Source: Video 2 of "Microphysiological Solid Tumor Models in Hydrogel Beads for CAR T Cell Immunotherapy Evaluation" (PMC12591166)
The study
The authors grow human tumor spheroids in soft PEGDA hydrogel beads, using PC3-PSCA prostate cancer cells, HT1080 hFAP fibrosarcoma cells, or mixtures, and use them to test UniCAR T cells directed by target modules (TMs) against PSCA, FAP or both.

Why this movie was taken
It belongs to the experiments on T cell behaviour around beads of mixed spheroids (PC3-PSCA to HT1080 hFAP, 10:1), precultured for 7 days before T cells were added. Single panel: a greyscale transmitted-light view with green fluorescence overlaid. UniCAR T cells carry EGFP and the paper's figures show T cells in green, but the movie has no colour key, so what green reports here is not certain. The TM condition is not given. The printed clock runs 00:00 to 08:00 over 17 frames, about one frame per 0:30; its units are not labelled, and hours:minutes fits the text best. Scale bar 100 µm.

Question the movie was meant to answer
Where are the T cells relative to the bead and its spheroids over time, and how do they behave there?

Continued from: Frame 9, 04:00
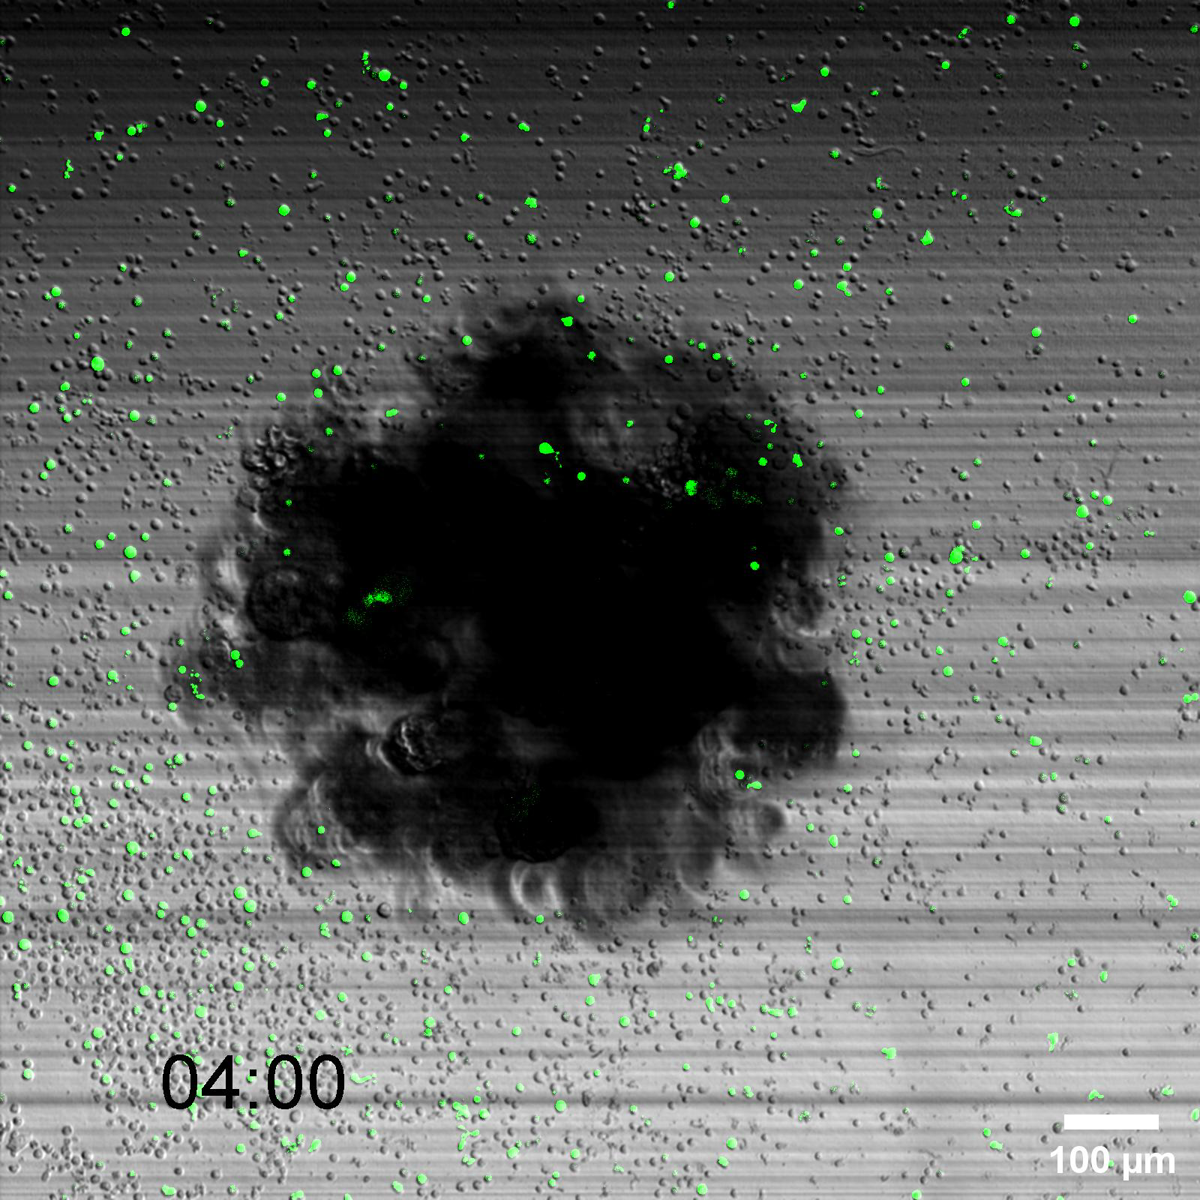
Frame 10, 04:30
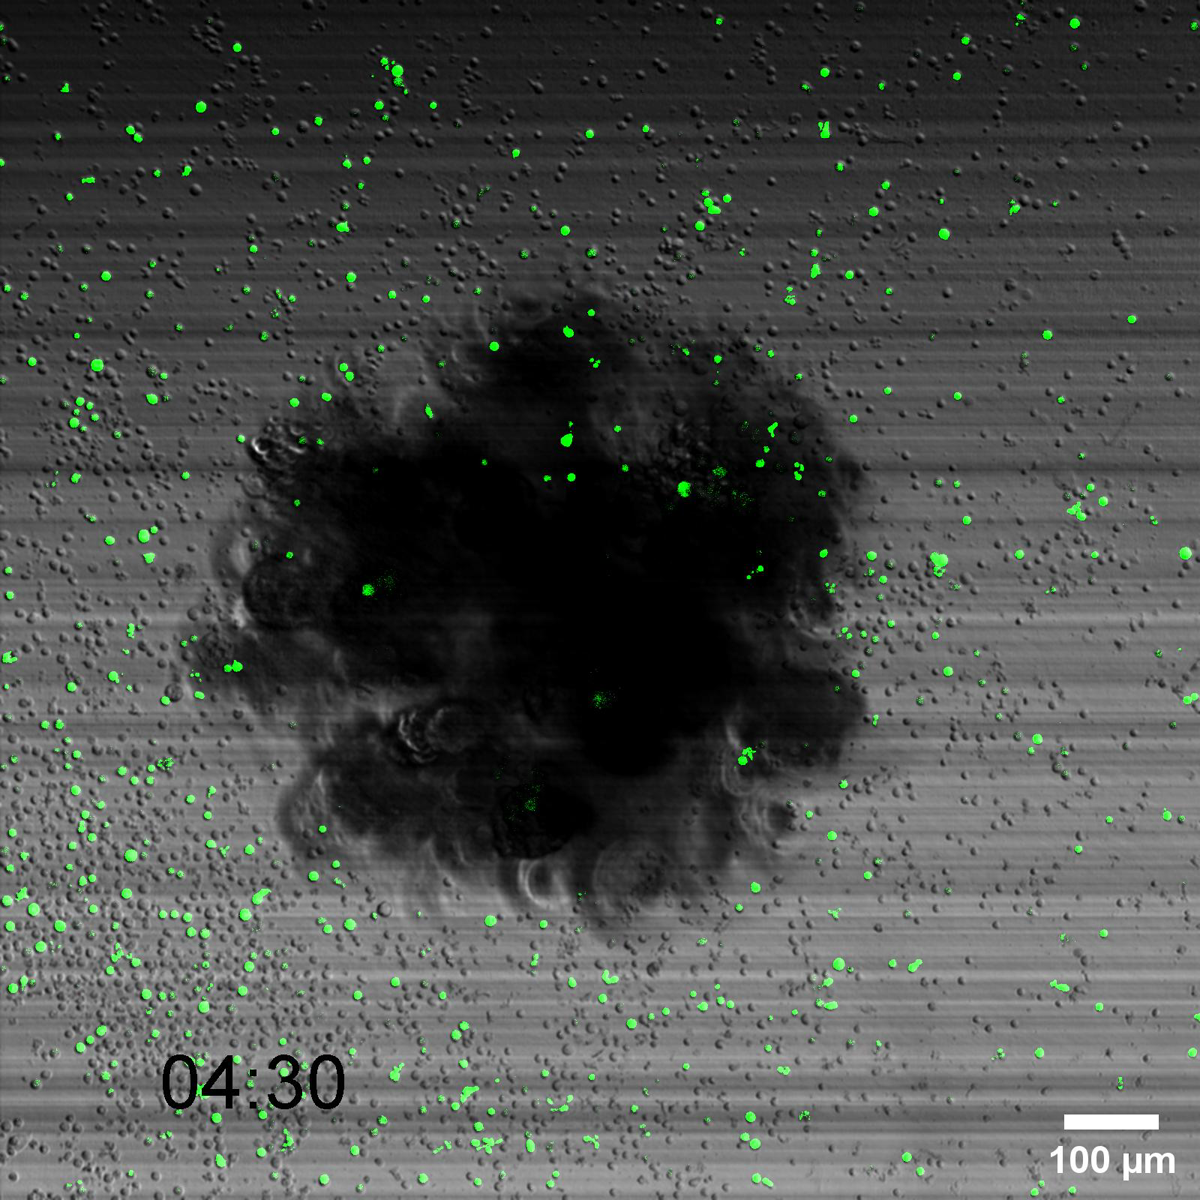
The bead itself has shifted, while the bright cell on the upper spheroids probably remains in its pause. The cell lies about 20 µm from its last position, but the upper spheroids beneath it moved by about the same distance in the same direction, so the cell was most likely carried along rather than crawling. Its shape stays compact. A tumor contact, an antigen-independent pause, trapping and early death all remain possible. The compact object on the right spheroid moved less than 10 µm and the opposite way, so parts of the bead are at different depths or the bead rolled slightly.

This displacement also complicates the fluorescence within the tumor outline. The left spheroid's grainy patch has condensed into a roughly cell-sized spot with a fainter haze, a faint patch on a lower spheroid has strengthened, and another has appeared nearer the bead center. Because these changes coincide with the bead's shift, a new viewing depth explains them at least as well as moving T cells or dying tumor cells.

Two fluorescent objects at the lower right margin now form a tight, irregular cluster, and the pair at the left margin still holds together. The bead shows no clear breakdown.

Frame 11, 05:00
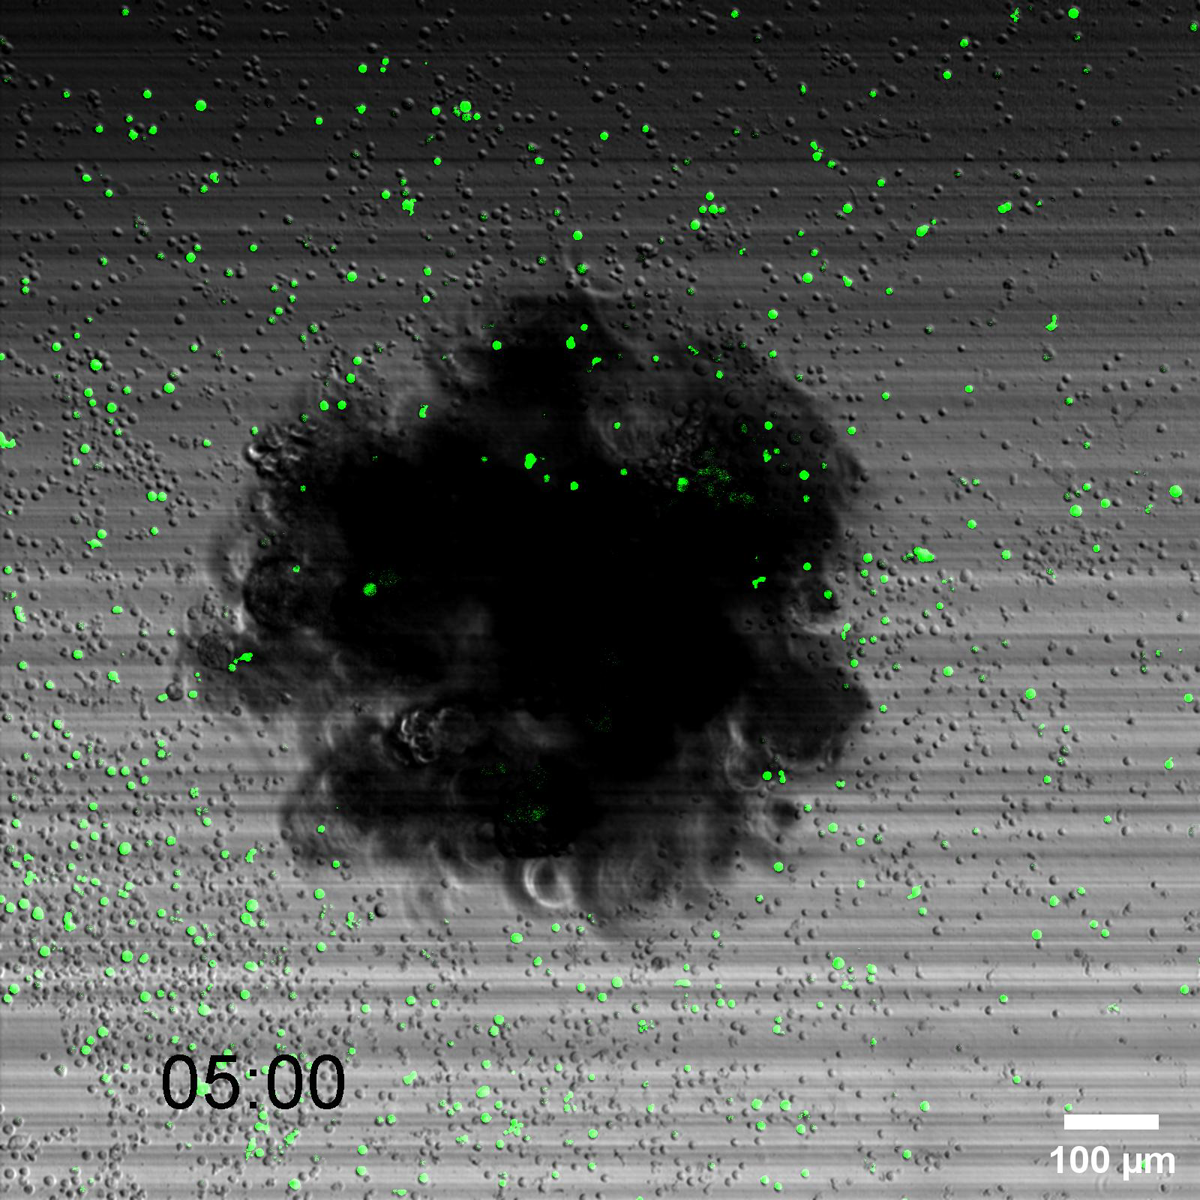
At least one fluorescent cell on the tumor is crawling again. The bright cell over the upper spheroids travelled about 45 µm toward the left and the bead center, roughly 1.5 µm/min if it is the same cell. The upper spheroids shifted only a few micrometres and the compact object about 5 µm, so the bead did not carry it along. Its near-stop was therefore a pause of about an hour, which makes early death or firm trapping less likely and strengthens stop-and-go searching and EGFP for this cell, though not for every fluorescent object.

Contacts differ in how long they last. At the lower right margin, the tight cluster has separated into a round cell and a small, two-lobed neighbor. At the left margin, the pair stays together, and one partner has stretched out a tail, a shape consistent with a living, motile cell.

The left spheroid's spot has held its place. Grainy glow beside the compact object covers more area but is not brighter overall, while the patch near the bead center has gone, so it was transient. Cells moving in depth or a focus change could explain this; local tumor death remains possible, but the bead shows no breakdown.

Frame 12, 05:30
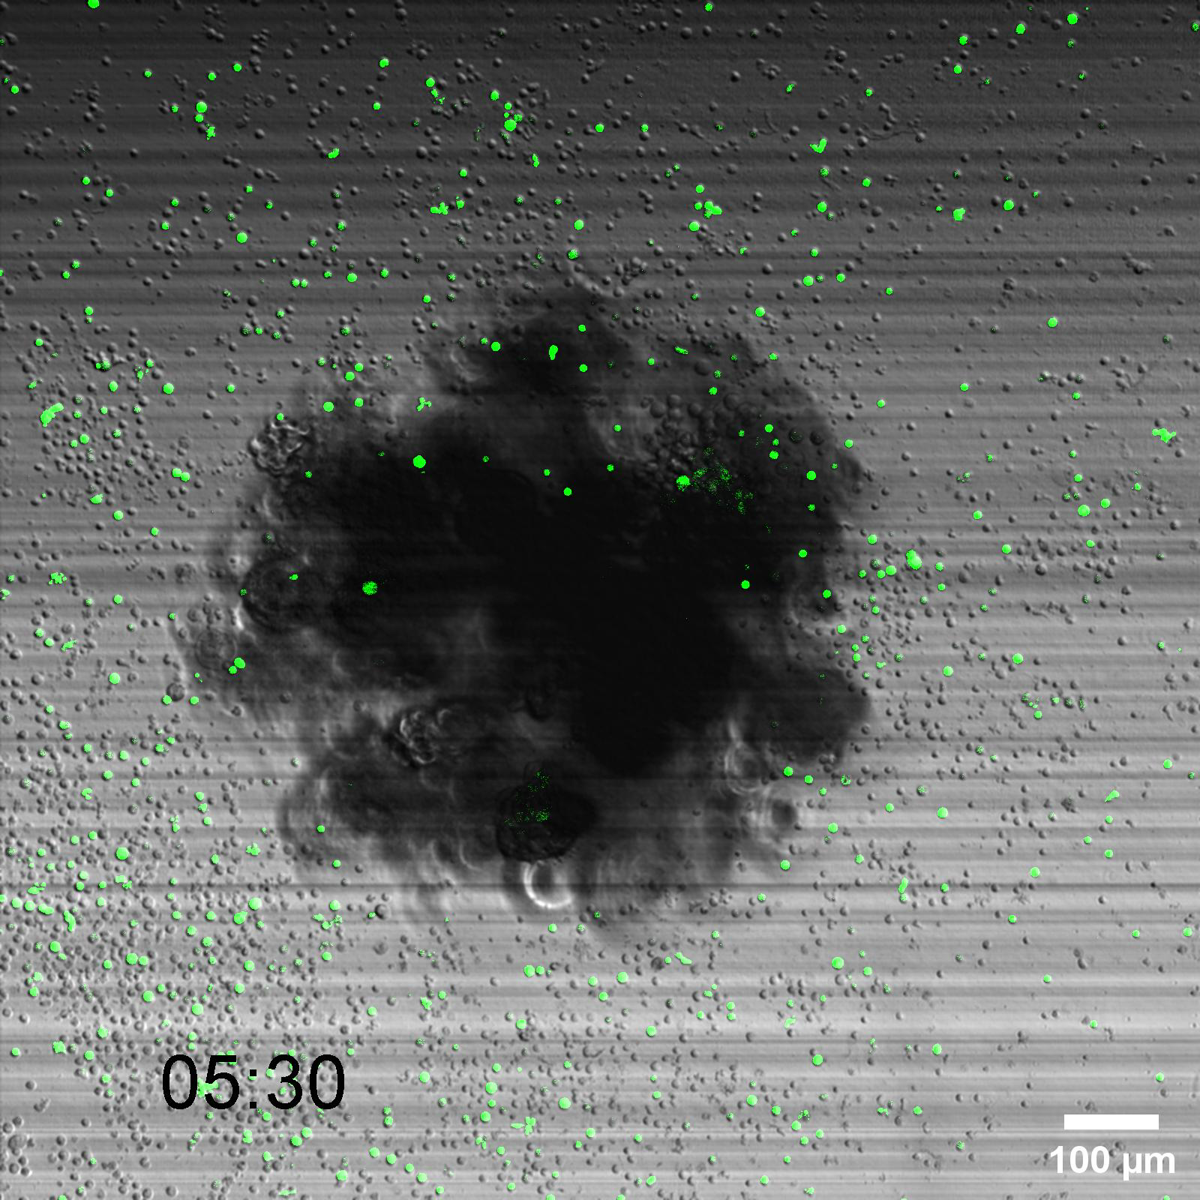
The bright cell over the upper spheroids is probably in another fast phase of searching. The best match now lies about 115 µm farther toward the left side of the tumor, which would be nearly 4 µm/min. That is within the range for crawling T cells in other settings, but the larger jump makes its identity less certain. Nearby fluorescent cells moved only short distances, and the compact object on the right spheroid and the left spheroid's spot stayed put, so cells differ in motility or some are held by contact, trapping or death.

At the lower right margin, two fluorescent cells now sit apart. If they are the earlier pair, their association has loosened further.

Patches on the right and lower spheroids persist while those near the bead center have faded, so there is no steady spread of fluorescence through the tumor. Small rounded cells over the upper right spheroid and the lower lobe's edge are clearer, but the dark tumor also looks lighter overall, so this is not evidence of T cell arrival or tumor thinning.

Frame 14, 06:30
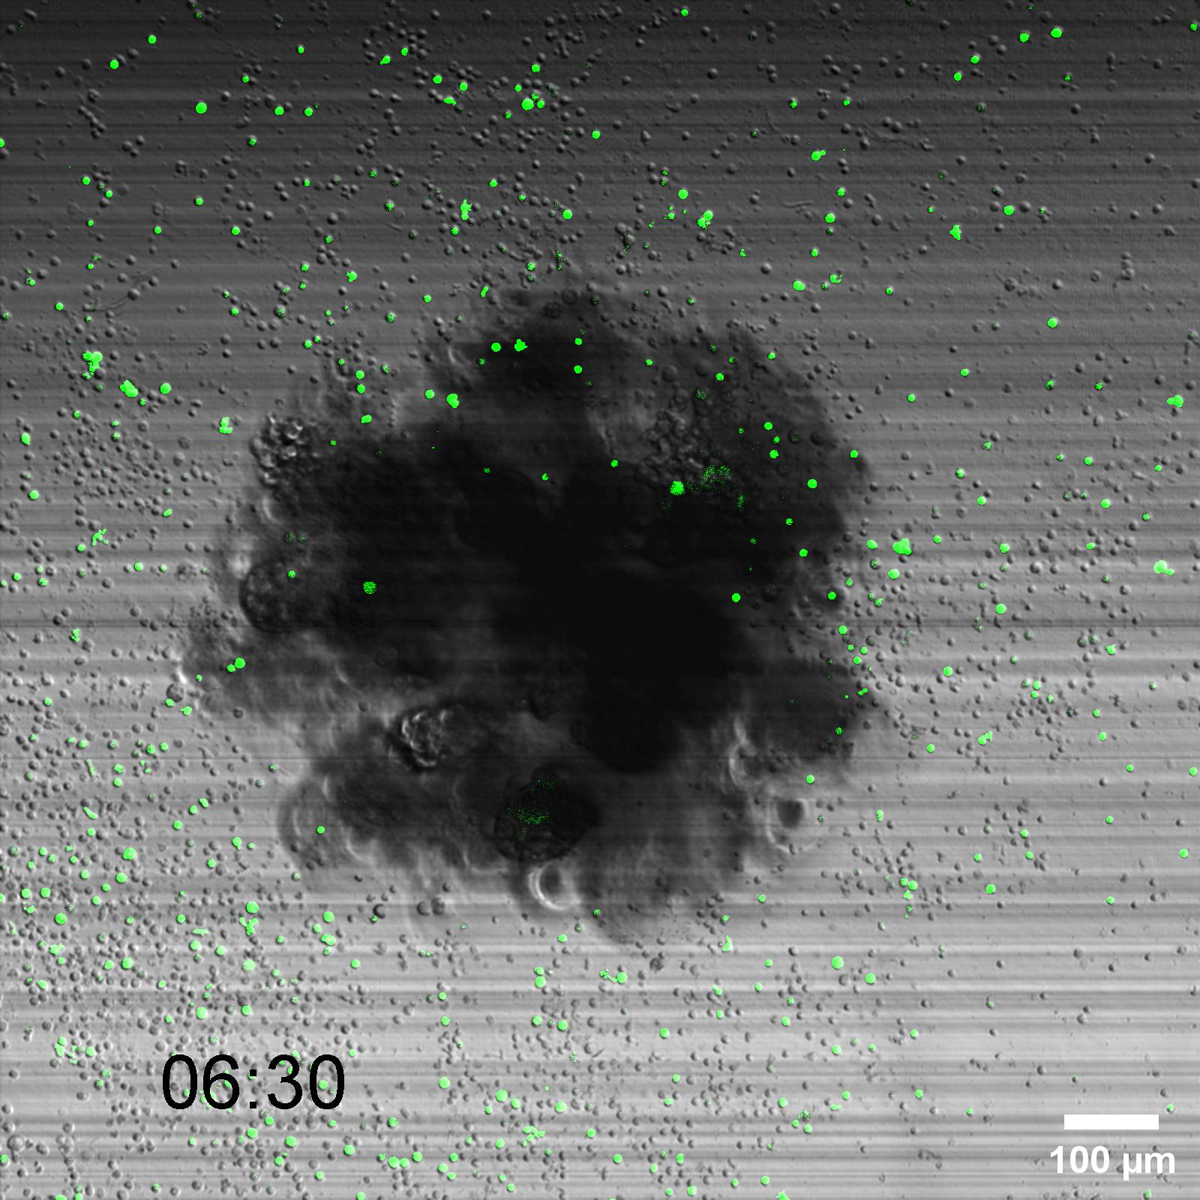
The bright cell over the upper spheroids has changed course again, now moving outward toward the tumor's upper left edge. It travelled roughly 45 µm by 06:00 and another 30 µm by 06:30, about 1.5 then 1 µm/min. This fits continued searching without lasting capture. A second fluorescent cell nearby also moved, by about 15 then 25 µm, toward a stationary neighbor, while the left spheroid's spot stayed fixed. Several fluorescent cells over the right spheroid barely moved, so individual behavior or adhesion differs; stable tumor contact, trapping and death remain alternatives. The left-margin pair, together since about 03:30 if neither partner was exchanged, has rounded up.

At the lower right margin, one cell probably stayed in place for the hour while another appears to have moved along the adjacent lobe. Small fluorescent points now lie on that lobe's edge, possibly cell fragments or parts of arriving cells.

Glow on the right spheroid has narrowed and the lower patch persists. Away from the bead, fluorescent objects have begun to decline, by about a tenth overall since 05:30, and more of those left hold still: nearly 40% keep their place over a half hour, against about 10% near 01:00. T cells settling down, adhering or dying could all do this. The bead remains largely intact, so progressive tumor killing is still not evident.

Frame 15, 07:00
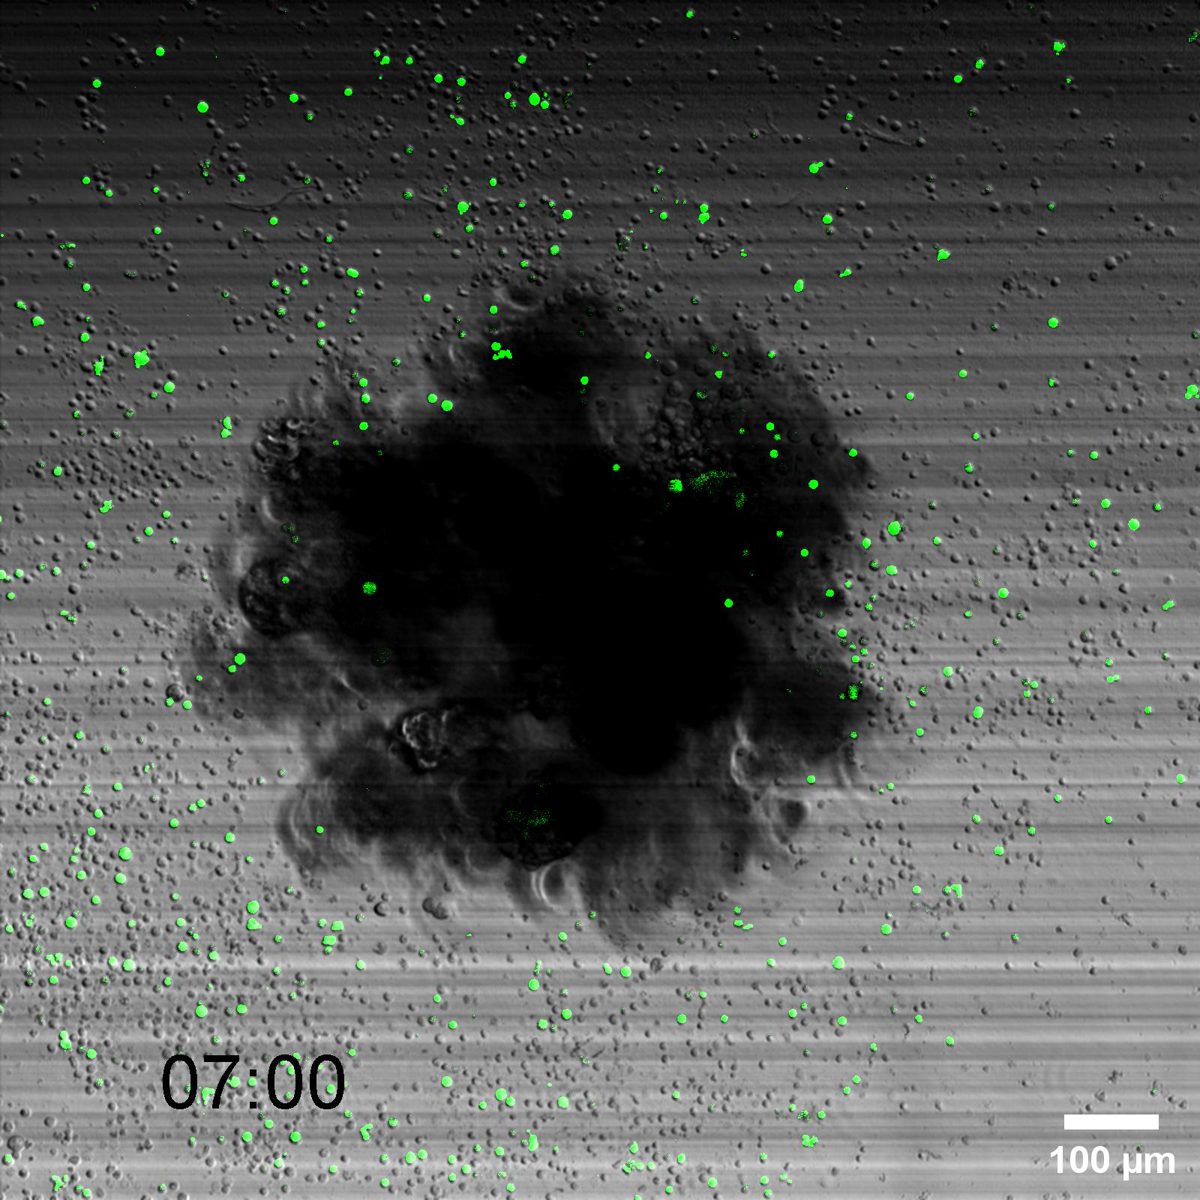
Searching cells over the tumor have slowed, and two have come together. On the upper spheroids, the second moving cell covered about another 20 µm and now lies against its stationary neighbor. The bright cell, last seen heading for the upper left edge, has probably advanced only about 10 µm and sits beside another nearly stationary fluorescent cell. Pausing at a shared tumor target or T cell-T cell contact could explain this, but so could an ordinary stop-and-go pause, and depth is unresolved.

At the lower right margin, the small points have been replaced by a grainy, cell-sized signal. That favors a cell arriving or moving into focus over scattered fragments, though a dying, breaking-up cell remains possible. A nearby cell shifted about 15 µm, while another held its place.

The compact object and glow on the right spheroid, the left spheroid's spot and the lower patch all persist. The spheroids stay largely intact, so local contacts are not yet matched by visible tumor destruction.

